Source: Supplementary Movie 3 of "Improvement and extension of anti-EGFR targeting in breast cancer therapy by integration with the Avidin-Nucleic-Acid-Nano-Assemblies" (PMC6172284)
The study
The authors build ANANAS, protein nanoparticles about 120 nm across made of avidin assembled on nucleic acid, and attach dyes, drugs or cetuximab, an antibody against the receptor EGFR. They compare how these particles and antibody conjugates interact with two human breast cancer cell lines that differ in EGFR level: MDA-MB-231 (high) and MCF-7 (about 20-fold lower).

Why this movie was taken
It shows the non-targeted formulation, ANANAS-Atto488 (15 µg/mL), which carries dye but no cetuximab. Live cells in a flow chamber are exposed to the particles from 4 to 20 min, then kept under low flow of particle-free medium. Left panel: MDA-MB-231; right panel: MCF-7. Grey is phase contrast, blue is Hoechst 33342 (nuclei), green is Atto488 (nanoparticles). 60x objective; one frame every 2 min, clock printed from 0 to 62 min. Scale bar 20 µm.

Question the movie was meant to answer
What happens to nanoparticles without the antibody when they flow over each cell line: is there any green signal on or in the cells, and if so where and when?

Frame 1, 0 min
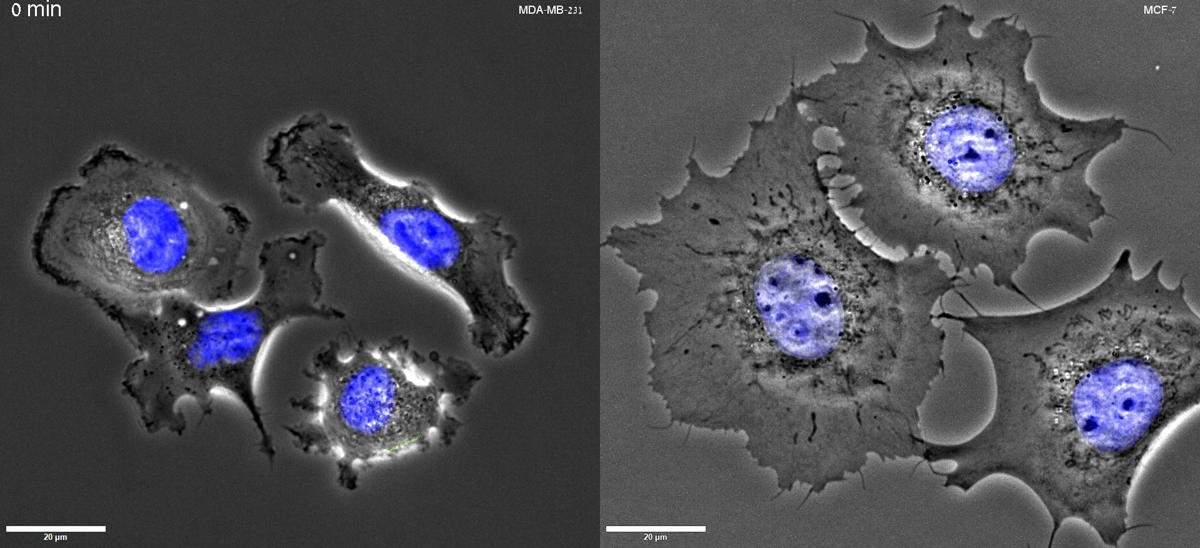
Two breast cancer lines are at rest before the particles arrive, so this frame sets the baseline for uptake without a targeting antibody. EGFR normally binds ligand, or cetuximab, at the plasma membrane and can carry it into endosomes. These avidin particles lack cetuximab, so any capture would have to come from nonspecific sticking to the surface or from bulk uptake such as macropinocytosis. If binding needs the antibody, even the EGFR-rich MDA-MB-231 cells should stay largely unlabelled.

The MDA-MB-231 cells look motile and mesenchymal: they are small and polarised, with phase-dark ruffles along their lamellipodia and, in one cell, a thin tapering tail. The lowest cell is more compact, with a bright halo and ragged edge, so it is probably thicker and less spread. Ruffling matters because such membrane can engulf fluid and particles. The MCF-7 cells are broad and flat, two of them joined by thin strands across a gap. Dark threads, probably mitochondria, radiate from a granule-rich perinuclear zone, and Hoechst-poor nucleoli stand out in intact nuclei.

Atto488 signal is essentially absent. The one faint streak, on the compact MDA-MB-231 cell, precedes exposure at 4 min, so it is probably autofluorescence or stray material, and should not be counted as uptake.

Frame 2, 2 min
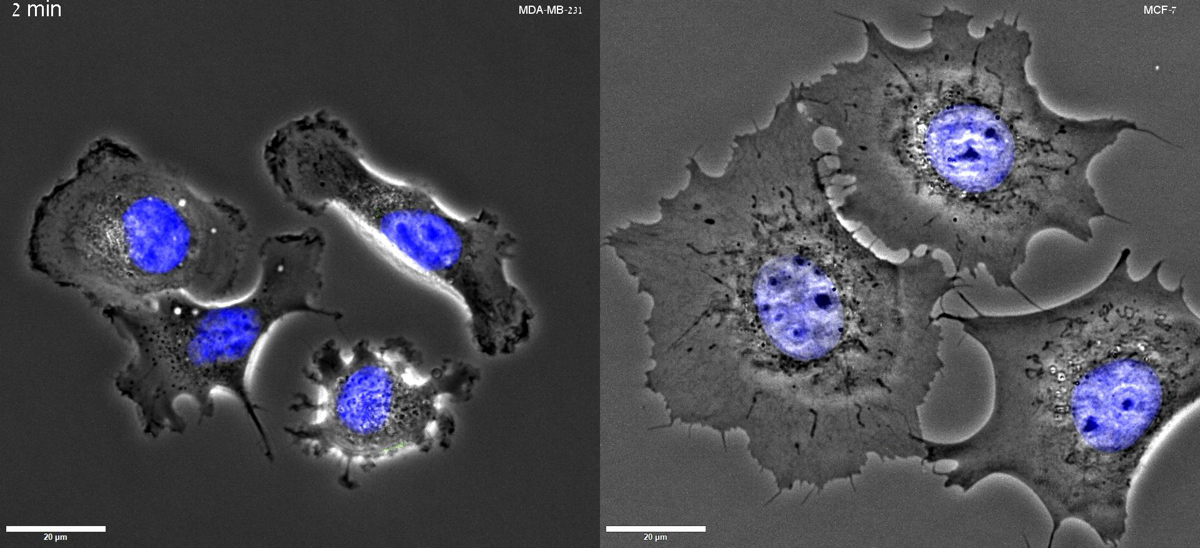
The MDA-MB-231 cells are remodelling their edges before any particles arrive, so their surface is already busy without a nanoparticle stimulus. Over 2 min the dark ruffles on the lamellae redistribute, with those facing the middle cell fading on the upper-left cell, and the compact cell's ragged lobes change shape. This is probably Arp2/3-driven actin assembly at the edge balanced by rearward flow and myosin contraction, since the edges rework while the cell bodies hardly move. The MCF-7 cells keep nearly the same outlines, while some perinuclear granules and dark threads shift slightly, as expected from transport along microtubules. Any later difference between the lines could therefore reflect membrane activity as well as EGFR level.

The Atto488-channel streak persists on the compact cell at about half its first strength, and a much weaker speck appears beside the elongated cell's nucleus. Both precede exposure, so they are probably autofluorescence, and they set the level that real particle signal must exceed in MDA-MB-231. The MCF-7 cells show no comparable signal yet, so even single dots there would be new.

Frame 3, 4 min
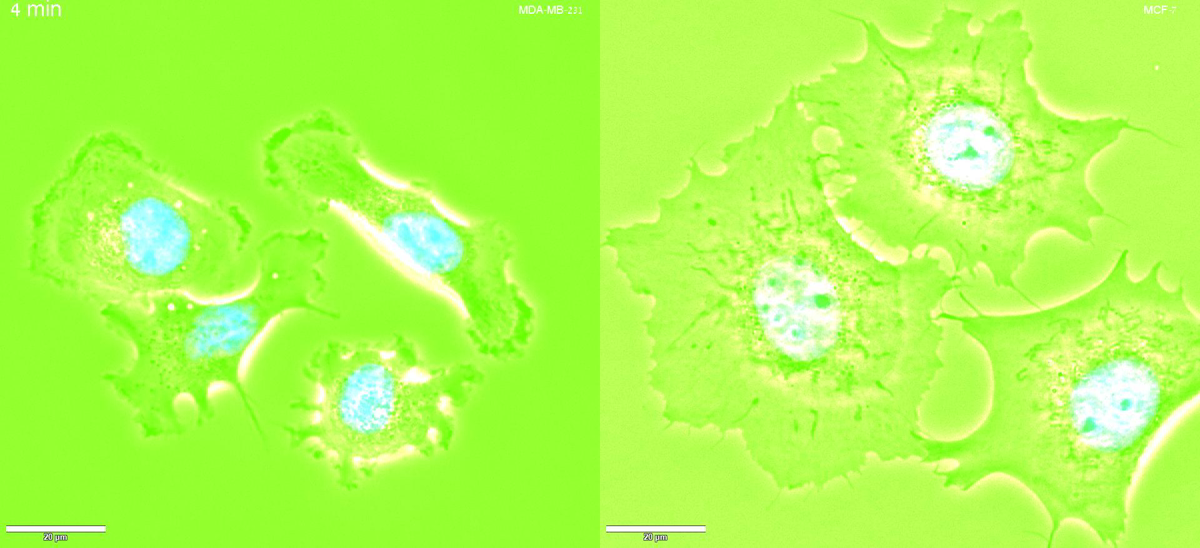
The nanoparticles have now arrived and bathe both cell lines, but this does not yet show that any cell has bound them. Atto488 signal has jumped from near zero to saturating within one interval, and it fills the cell-free medium as strongly as the cells. That is the pattern of free particles in suspension. At about 120 nm they should diffuse several square micrometres per second, so individual particles blur into a haze, and fluid above each cell probably adds signal over its body. No cell edge, ruffle or perinuclear zone clearly stands out from the bath, although saturation would hide modest binding.

The cells show no obvious shock from the new fluid: nuclei and outlines stay in place, and the MCF-7 cells remain spread. The compact MDA-MB-231 cell keeps reshaping its ragged lobes, as it did before exposure, so particles need not be the cause. Retention can be judged only after washout.

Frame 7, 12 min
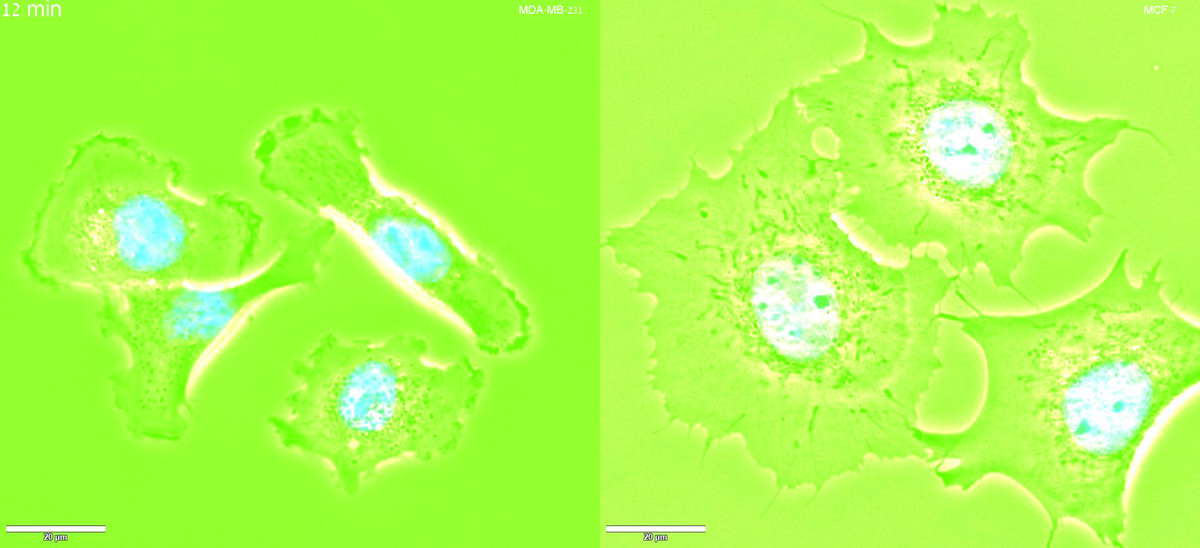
The MDA-MB-231 cells keep reshaping while bathed in particles, with no sign yet of particle capture. Atto488 stays uniformly high in medium and cells in both lines, with no rim or puncta standing out, but saturation would still hide weak binding.

The compact MDA-MB-231 cell flattens: the bright clefts between its lobes mostly close by 10 min and a more continuous lamella surrounds it, probably as actin-driven protrusion fills in its edge. The middle cell draws in its thin lower process, its broad upper lamella narrows toward the elongated cell, and its nucleus shifts a few micrometres, suggesting protrusion coupled to contraction. Several round, phase-bright bodies in this and the upper-left cell fade or move out of focus. They could be macropinosomes, but they were present before exposure, so they are not evidence of particle uptake.

The MCF-7 cells are quieter but not static. The lower cell draws in the edge that faces open medium by about 4 µm, probably by contraction of a thin margin, while the scalloped gap between the upper and left cells narrows, probably as thin lamellae spread over it.

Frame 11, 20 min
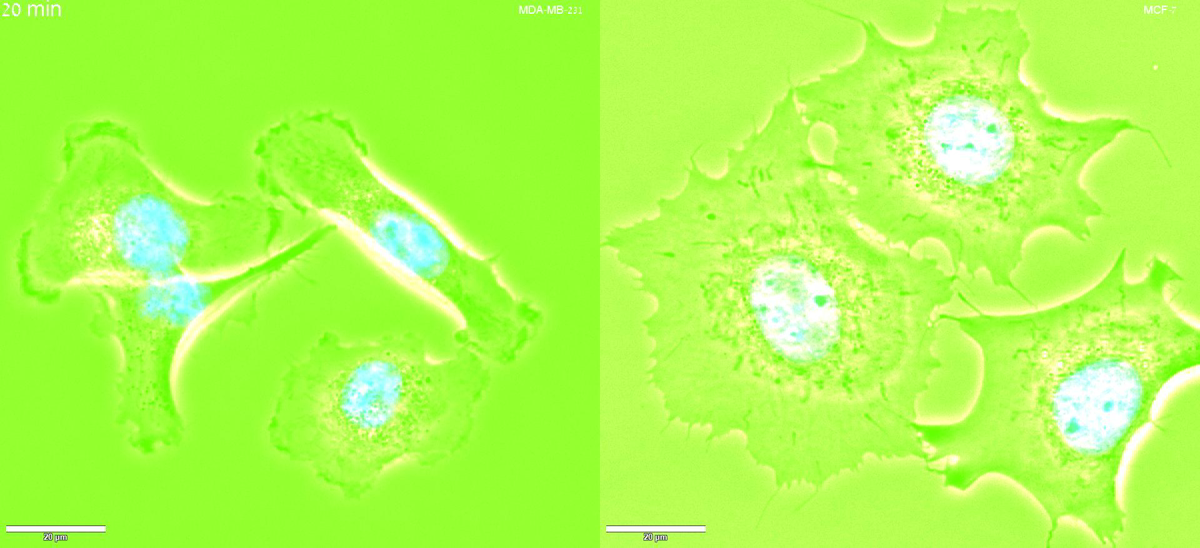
Two MDA-MB-231 cells are shifting between protrusion and contraction, while the nanoparticle bath still gives no evidence of capture. The middle cell's broad arm toward the elongated cell progressively narrows to a thin process with its tip still near that neighbour, and its nucleus moves about 5 µm the other way, until it abuts or overlaps the upper-left cell's nucleus in projection. Actomyosin probably draws in the arm's sides while the tip stays anchored; fine lines beside it by 20 min may be retraction fibres. The upper-left cell advances its ruffled lamella by about 4 µm as its upper edge turns concave, and a small new lamella appears on the far side of the arm by 18-20 min. The compact cell's ragged margin smooths and loses contrast, consistent with further thinning.

In MCF-7, the cleft between the upper and left cells nearly closes, supporting slow lamellar spreading. The lower cell instead keeps contracting: its free edge draws in by about 3 µm more and its nucleus moves about 2 µm away from that edge.

At the scheduled end of exposure, Atto488 remains saturating in the medium and over both lines, so washout must reveal any retained particles.

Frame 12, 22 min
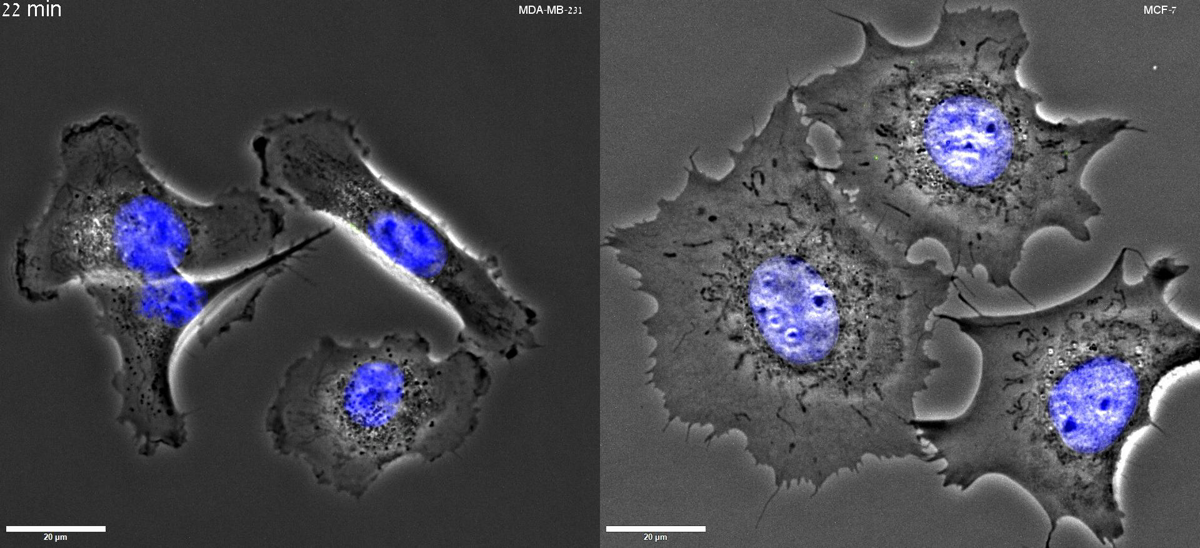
Washout shows that neither cell line has retained a substantial load of untargeted particles after about 16 min of exposure. Atto488 collapses from saturation to near background within one interval, leaving no bright rim, ruffle or perinuclear cluster, so the earlier signal came mainly from free particles in the medium. This absence is meaningful: in companion movies of the study, cetuximab-bearing particles at the same concentration leave dense bright puncta on MDA-MB-231, and also on some MCF-7 cells, as soon as the bath clears. Here, the trace along the elongated MDA-MB-231 cell's edge lies within the range seen before exposure, so it is not convincing uptake. A sharp dot in the upper MCF-7 cell had no counterpart before exposure and could be a single retained particle or cluster. Without cetuximab, high EGFR evidently gives these particles no strong foothold, although weak binding that reverses during washing could be missed.

The MDA-MB-231 cells remain active. The middle cell's arm thins further, with fine fibres beside it supporting retraction. The small ruffle-edged lamella on its concave side enlarges in line with the upper-left cell's front across the arm, so it is probably that neighbour advancing beneath it. Despite such ruffling, no labelled macropinosomes appear. In MCF-7 the cleft between the upper and left cells closes along most of its length.

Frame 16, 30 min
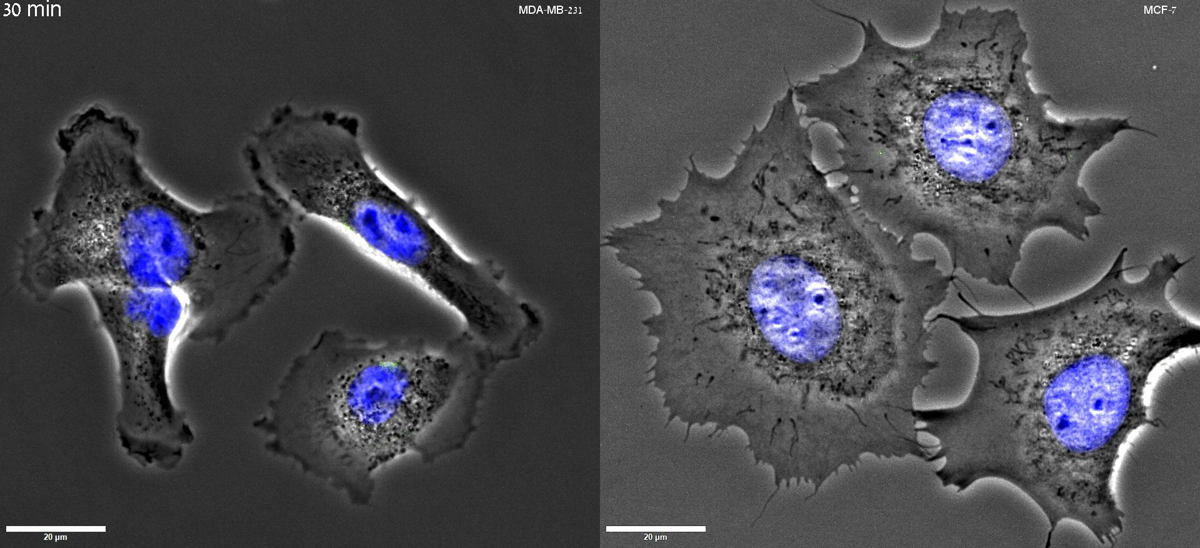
The middle MDA-MB-231 cell pulls in its arm, and its neighbour's lamella occupies the space. The tip shortens only slightly until 26 min, then the arm recoils by roughly 15 µm before 28 min, leaving a short remnant that is gone by 30 min. Slow narrowing followed by a snap suggests that actomyosin tension built up until the tip adhesions released. From 24-26 min the upper-left cell's ruffled front runs unbroken across the arm, and it becomes one continuous fan near the elongated cell. The elongated cell's nucleus moves about 4 µm toward its broad lamella although that front barely advances, so the nucleus is moving within the cell rather than being carried along.

Retention remains negligible after about 10 min of washing. A faint Atto488-channel patch appears at the compact cell's nuclear rim only at 30 min. Granules sharpen in all the MDA-MB-231 cells at 28 min, so a focus change may have helped reveal it; a few particles or autofluorescence are both possible. The dot in the upper MCF-7 cell persists, though dimmer at 30 min, which fits something attached to or inside that cell. The lower MCF-7 cell continues to draw in its free edge.

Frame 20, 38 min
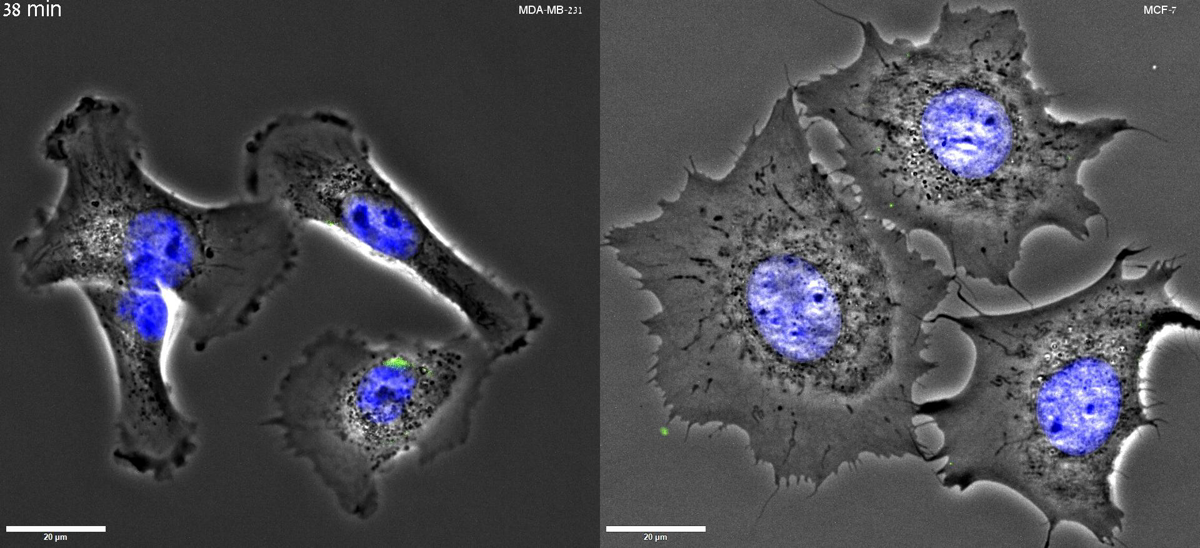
Nanoparticle retention remains sparse, but the compact MDA-MB-231 cell now carries one clear Atto488-channel patch. The signal capping its nuclear rim stays faint until 36 min, then brightens about fourfold by 38 min into a crescent 4-5 µm wide. With particle-free medium flowing, this is unlikely to be fresh bulk uptake. Particles taken up nonspecifically could be gathering in juxtanuclear endosomes or lysosomes, but such a sudden rise also fits a focus shift, since nuclear texture sharpens in the same frame. This cell already had a faint streak before exposure, so autofluorescence is not excluded either.

The other MDA-MB-231 cells show only a weak trace on the elongated cell's edge, despite continued ruffling. In MCF-7, the first dot in the upper cell persists and a second appears near its margin from 34 min, each following the cell. They could be single bound or internalised particles. A spot beside the left cell's edge appears only at 38 min, probably a drifting or substrate-bound particle.

The lower MCF-7 cell contracts clearly: its free margin forms a bay and draws in by about 8 µm, with fine strands at the edge that are probably retraction fibres, while its nucleus shifts away. The compact MDA-MB-231 cell draws in its left margin, leaving a spike behind, while its nucleus shifts about 1.5 µm the opposite way.

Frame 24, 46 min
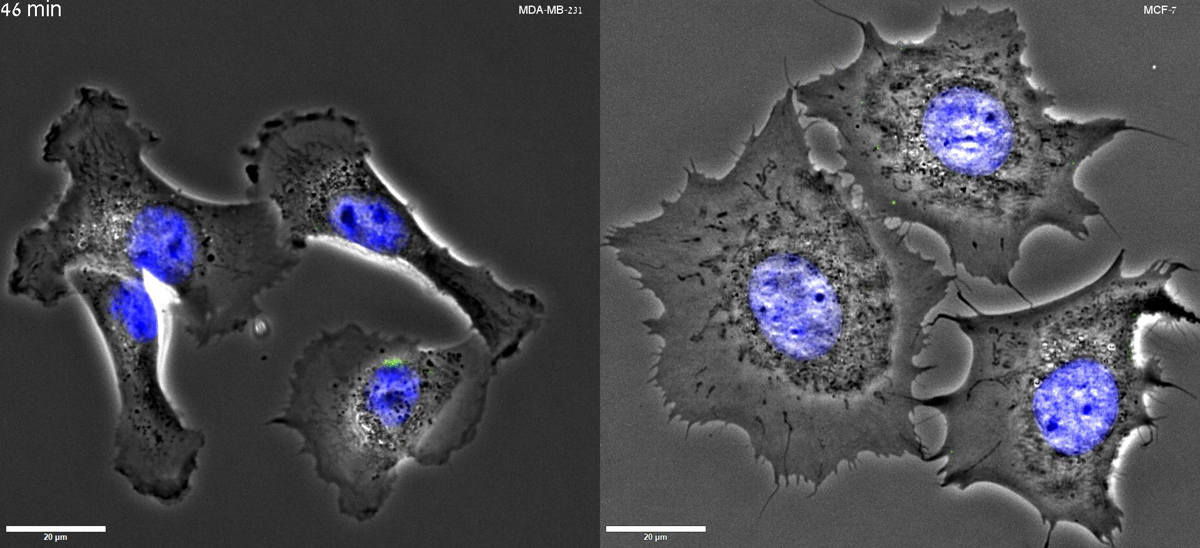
The compact MDA-MB-231 cell keeps its Atto488-channel patch, but the patch does not grow or spread, so particle retention remains a sparse exception. It caps the same side of the nucleus through 44 min and falls to about half its strength by 46 min. Its persistence under flow makes passing debris unlikely. Yet the main granule cluster lies on the opposite side of the nucleus, so a particle-filled lysosome cluster is not clearly supported. Focus-dependent juxtanuclear particles or autofluorescence remain possible. In MCF-7, the spot beside the left cell vanishes by 40 min, supporting a passing or loosely attached particle; the upper cell keeps its two persistent dots.

The middle MDA-MB-231 cell is moving away from its upper-left neighbour. Its far foot advances about 5 µm, its nucleus shifts about 2 µm the same general way, and a gap opens between the two nuclei, suggesting that protrusion at the foot is coupled to actomyosin pulling the nucleus forward. The elongated cell's nucleus shifts similarly toward its broad lamella.

The lower MCF-7 cell changes from smooth withdrawal to mixed activity. Its bay deepens slightly, but from 42 min phase-dark spikes extend outward from the edge, and by 46 min one has become a long filament. Spikes that lengthen from a nearly stationary edge are more likely new filopodia-like protrusions than retraction fibres alone.

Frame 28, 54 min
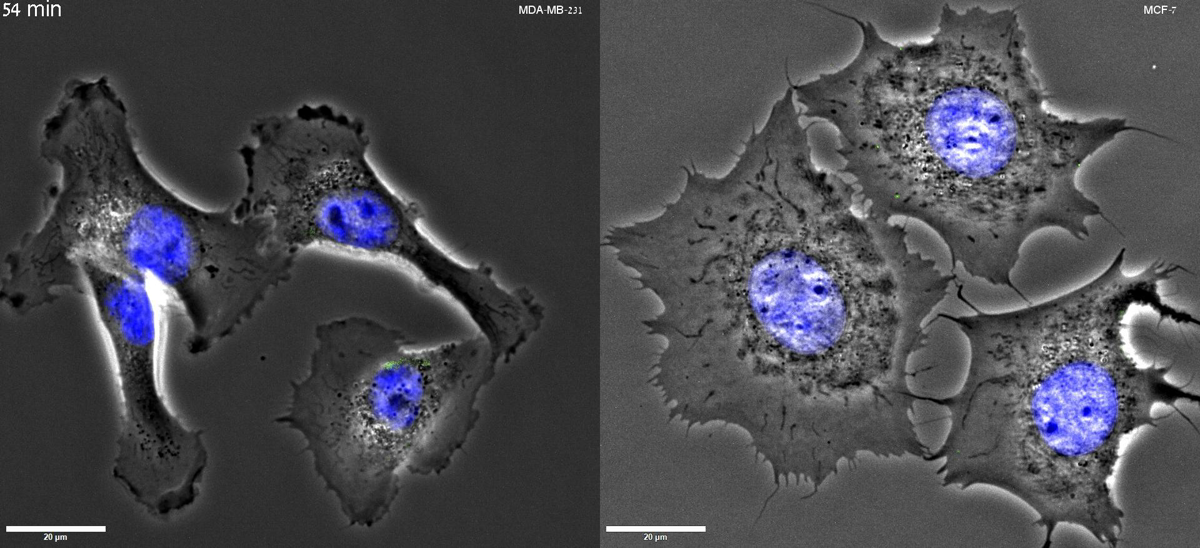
The particle result still holds: neither line is building up untargeted nanoparticles more than 30 min into washout. The compact MDA-MB-231 cell's juxtanuclear Atto488-channel patch brightens at 48 min, with a faint streak beside it, then weakens about fivefold by 54 min as phase and nuclear detail also soften. Because it also dipped at 46 min, that dimming was not a steady decline; a focus-sensitive small deposit or autofluorescence fits better than ongoing uptake. A few near-background specks flicker beside the elongated cell's nucleus. The upper MCF-7 cell carries its two persistent dots and a fainter one near its edge, still far from widespread loading.

The MDA-MB-231 cells keep moving and ruffling. The upper-left cell's fan tapers into a dark-tipped corner beside an increasingly concave side, while a dense ruffle appears along its front at 52 min and mostly clears by 54 min, probably transient actin assembly and folding. By 54 min curved folds also rise where this fan overlaps the elongated cell. The middle cell's foot extends about 2-3 µm as its body narrows, and the elongated cell's nucleus moves 2-3 µm further toward its broad lamella, supporting continued nuclear pulling. The compact cell's margin facing the elongated cell's narrow end becomes concave.

The lower MCF-7 cell's bay deepens beside a thickening dark protrusion, and gaps between the MCF-7 cells widen, so these cells are losing some contact.

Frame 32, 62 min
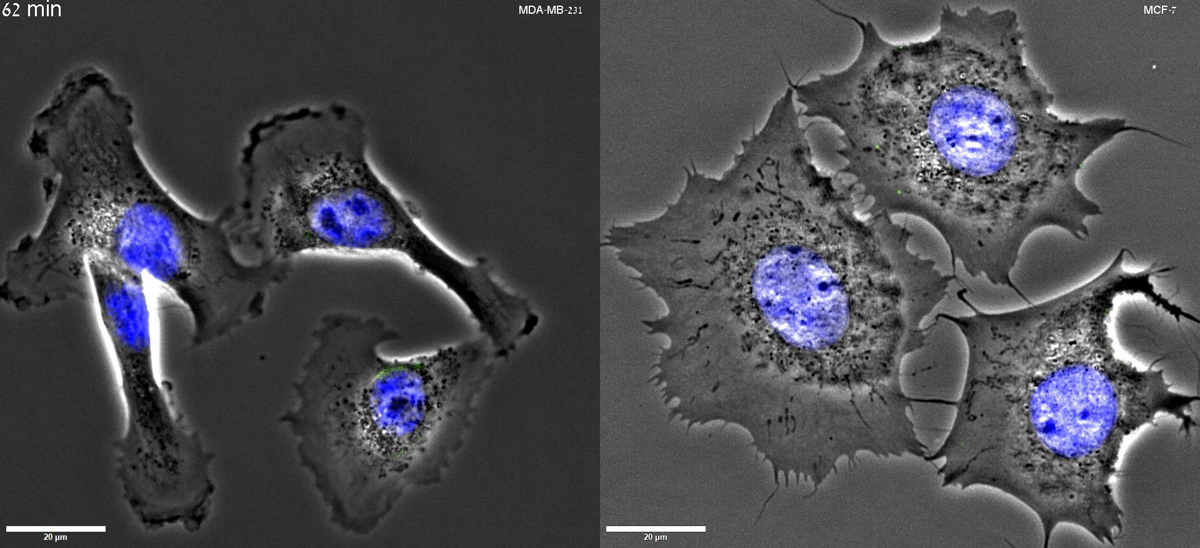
At the end of the movie, about 42 min into washout, neither line has accumulated untargeted particles, so high EGFR without cetuximab gives no lasting widespread capture. The compact MDA-MB-231 cell's juxtanuclear patch brightens at 58-60 min and drops about fourfold by 62 min, in step with a small spot beside the elongated cell's nucleus. At 60 min a streak also reappears on the compact cell's far side, in much the same place and direction as the streak seen before exposure. Such synchrony between cells favours a change in detection, and the recurring streak favours autofluorescence for at least part of this signal, although rare internalised particles in the patch are not excluded. The upper MCF-7 cell keeps a few tiny dots that had no counterpart before exposure, so these are better candidates for a handful of retained particles.

MDA-MB-231 membranes remain active. Where the upper-left cell's fan overlaps the elongated cell, a curved fold curls into a ring at 58-60 min, 5-6 µm across, then opens into a broken U-shaped fold about 9 µm wide by 62 min, probably a circular dorsal ruffle. Such rings can collapse and close into macropinosomes (PMC5481797), but this one widens instead, and the medium now lacks particles. The middle cell's foot advances another 2-3 µm. The compact cell's margin beside its nucleus folds into a deep notch.

The lower MCF-7 cell draws in its bay further, and the gaps between MCF-7 cells remain open.

